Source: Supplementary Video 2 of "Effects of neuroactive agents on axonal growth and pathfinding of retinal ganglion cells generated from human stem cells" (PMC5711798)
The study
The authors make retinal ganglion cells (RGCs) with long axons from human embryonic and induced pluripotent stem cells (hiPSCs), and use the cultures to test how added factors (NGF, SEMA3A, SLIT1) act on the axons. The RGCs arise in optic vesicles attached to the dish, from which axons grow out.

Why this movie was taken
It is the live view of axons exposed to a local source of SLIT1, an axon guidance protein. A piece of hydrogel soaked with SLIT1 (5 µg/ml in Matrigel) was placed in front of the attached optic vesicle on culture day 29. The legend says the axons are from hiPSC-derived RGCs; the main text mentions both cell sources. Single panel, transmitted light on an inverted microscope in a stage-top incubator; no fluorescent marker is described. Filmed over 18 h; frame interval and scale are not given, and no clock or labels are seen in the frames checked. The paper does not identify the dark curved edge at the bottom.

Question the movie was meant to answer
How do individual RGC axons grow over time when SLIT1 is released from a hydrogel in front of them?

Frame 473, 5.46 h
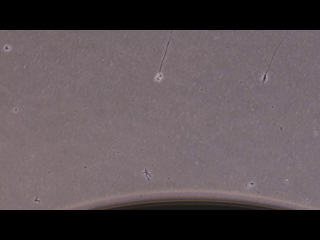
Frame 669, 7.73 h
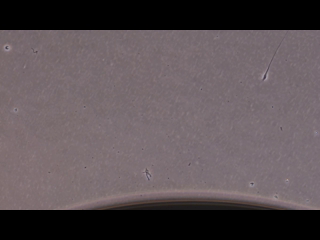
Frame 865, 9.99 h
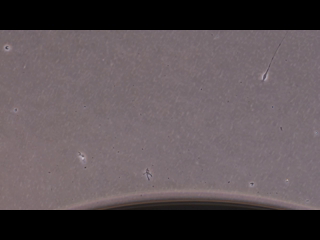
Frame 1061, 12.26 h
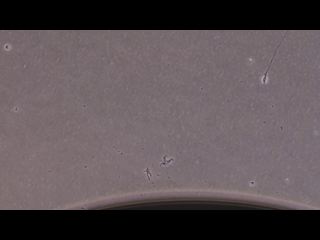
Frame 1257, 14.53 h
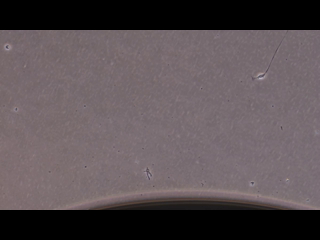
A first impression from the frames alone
One substrate site seems to act in turn as stall point, return point, turning pivot and pinned corner for about 13 h. Seen: the tip reaches this spot by about 4.6 h. It comes back to almost the same place after its excursions (about 5.5, 7.7, 9.3-10.0, 12.3 and 13.9 h), although the slip near 6.2 h carries it slightly behind. After the turn, the sharp bend sits within about a tip-width of this spot from about 15.4 h until it lets go near 17.85 h. The notes treat the stall, failed probe, turn and bend separately. Inference: one long-lived adhesion patch may set the stall position, protect the axon from the leader's full withdrawal and provide the pivot for the turn. If so, local adhesion, not distance from the SLIT1 source, chose where the axon stopped.

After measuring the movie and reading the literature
Axon stalls, kinks and turns near one spot
In one movie, one growing human nerve fibre stalled and wandered around a small stretch of dish, kinked there during a later forward probe, then turned there and kept a corner for over three hours; whether anything held it there when it first stalled, and so caused the stall, was not tested.

The tests that would show cause, imaging adhesion at the first stall, cutting the contact, and a control hydrogel, cannot be run on this movie. What follows concerns one axon.

The surviving axon advances until about 4.76 h, then wanders around a small stretch of dish before turning left. After drift removal (at most about 1.1 px), 180 of 277 bulb positions from 4.6 to 14.2 h lie within 4 px of one point. This is weaker than the first reader suggests. The best 1.5 px window is only mildly enriched over a random stall before 10 h (p=0.034), not over the whole period (p=0.185), and the tip ranges further than a walk made from its own shuffled steps. The bulb slips back near 6.2 h, though its tip stays at the place, and the first forward excursion shows a bend in only 2 of 14 frames. The returns alone do not establish a site.

The shaft gives the better evidence. During the later probe (10.5-12 h) it is kinked in 43 of 43 sampled frames, and after the turn (14.2-17.85 h) the corner lies within 4 px of the same point in 105 of 105. The corner creeps from about frame 1519, then lets go in frames 1549-1558. The bend straightens while the axon at y 44-53 moves at most about 0.4 px. A taut fibre keeps such a corner only if something holds it sideways. Attachment to the dish is the natural inference, but it is not seen; nothing marks the spot, and a dark dot at the corner travels with the axon. Because a further part of the shaft stays held upstream, a stretch or several contacts fits better than one patch.

The causal claim is untested. A corner where a tip turns is nearly guaranteed by geometry. No hold can be tested before 10 h, because the bulb covers the place. The neighbour snaps back mostly at 4.13-4.31 h, and this axon stops about 0.45 h later, so a shared cue could explain the stall; with one pair this may be chance. The two stalled at different distances from the dark edge, but Fig S2 leaves open whether that edge is the gel.

The paper reports withdrawal and redirection, and counts bent axons (Figs 7 and 8), but in what I read and viewed not this site or release. The nearest paper opened shows that adhesion separates halting from retracting growth cones; shaft tension against attachment is also known. What remains is one example of the sequence: a new case of a known kind.

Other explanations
(1) The stall was set by SLIT1 or another shared change, and attachment followed from standing still: about 50% for the stall itself. For: the leader, near-stationary from about 3.3 h, snaps back mostly at 4.13-4.31 h; the follower, already slower, stops at about 4.76 h, some 0.45 h later. One pair of axons, so the timing may be chance. Stalls at about 65-70 and 120 px from the dark edge speak against one threshold distance, but only if that edge is the gel; Fig S2 shows both a broad dark band and a separately outlined gel, so it may not be.
(2) Several contacts along the shaft, or a bound stretch, rather than one patch: about 60% against about 30% for one patch, given that a hold exists. For: rows y 44-53 stay put after release.
(3) Geometry: a turn leaves its corner where the tip stood, so 'pivot = return point' is nearly automatic. Very likely true for that coincidence; it does not explain why a corner lasts, nor the earlier probe kink.
(4) A stiff, self-supporting bend without a hold: about 15%. Against: it straightens within minutes.
(5) Drift or tracking error: under 5%.
(6) Visible debris: nothing seen; a molecular patch would be invisible. The dark dot at the corner travels with the axon on release, so it is not a mark on the dish.

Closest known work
PMC3705140 (opened; Rauch 2013), nearest: growth cones either halt while central adhesions stay engaged, or retract when they let go. Same: adhesion goes with halt or retreat. Differs: NG108-15 cells, no later kink or corner at the halt site, no SLIT1.
PMC5478281 (opened): tension and substrate attachment shape axon shafts; it cites anchor-point models of growth-cone paths (Li 1995, Nguyen 2016; not opened). Differs: axon-axon zippering.
PMC10376711 (opened; review): point contacts anchor growth cones; repellents turn or retract them by destabilising contacts.
PMC4624864, PMC6225807, PMC13342227: abstracts only.
Left as new: only the sequence in one axon, stall zone, later probe kink and corner within about 4 px, followed by release. Eight to ten searches do not prove it is absent from print.

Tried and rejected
Drift as cause. Returns as proof of a site: random-stall null weak, shuffled-walk null shows no confinement. Bends before 10 h: contaminated by the bulb. Curvature corner: drawn to the inside of the bend and unstable late, so line crossings used; the first version kept only bends over 12 degrees, redone without that filter. First row-wise shaft trace jumped to background; redone in a narrow window, still unusable at y 38 and poor at 41, 56-62 and 68 after release. Leader tracking failed twice and is frozen at 4.31-4.58 h even in the third version, so checked by eye. First drift script crashed.

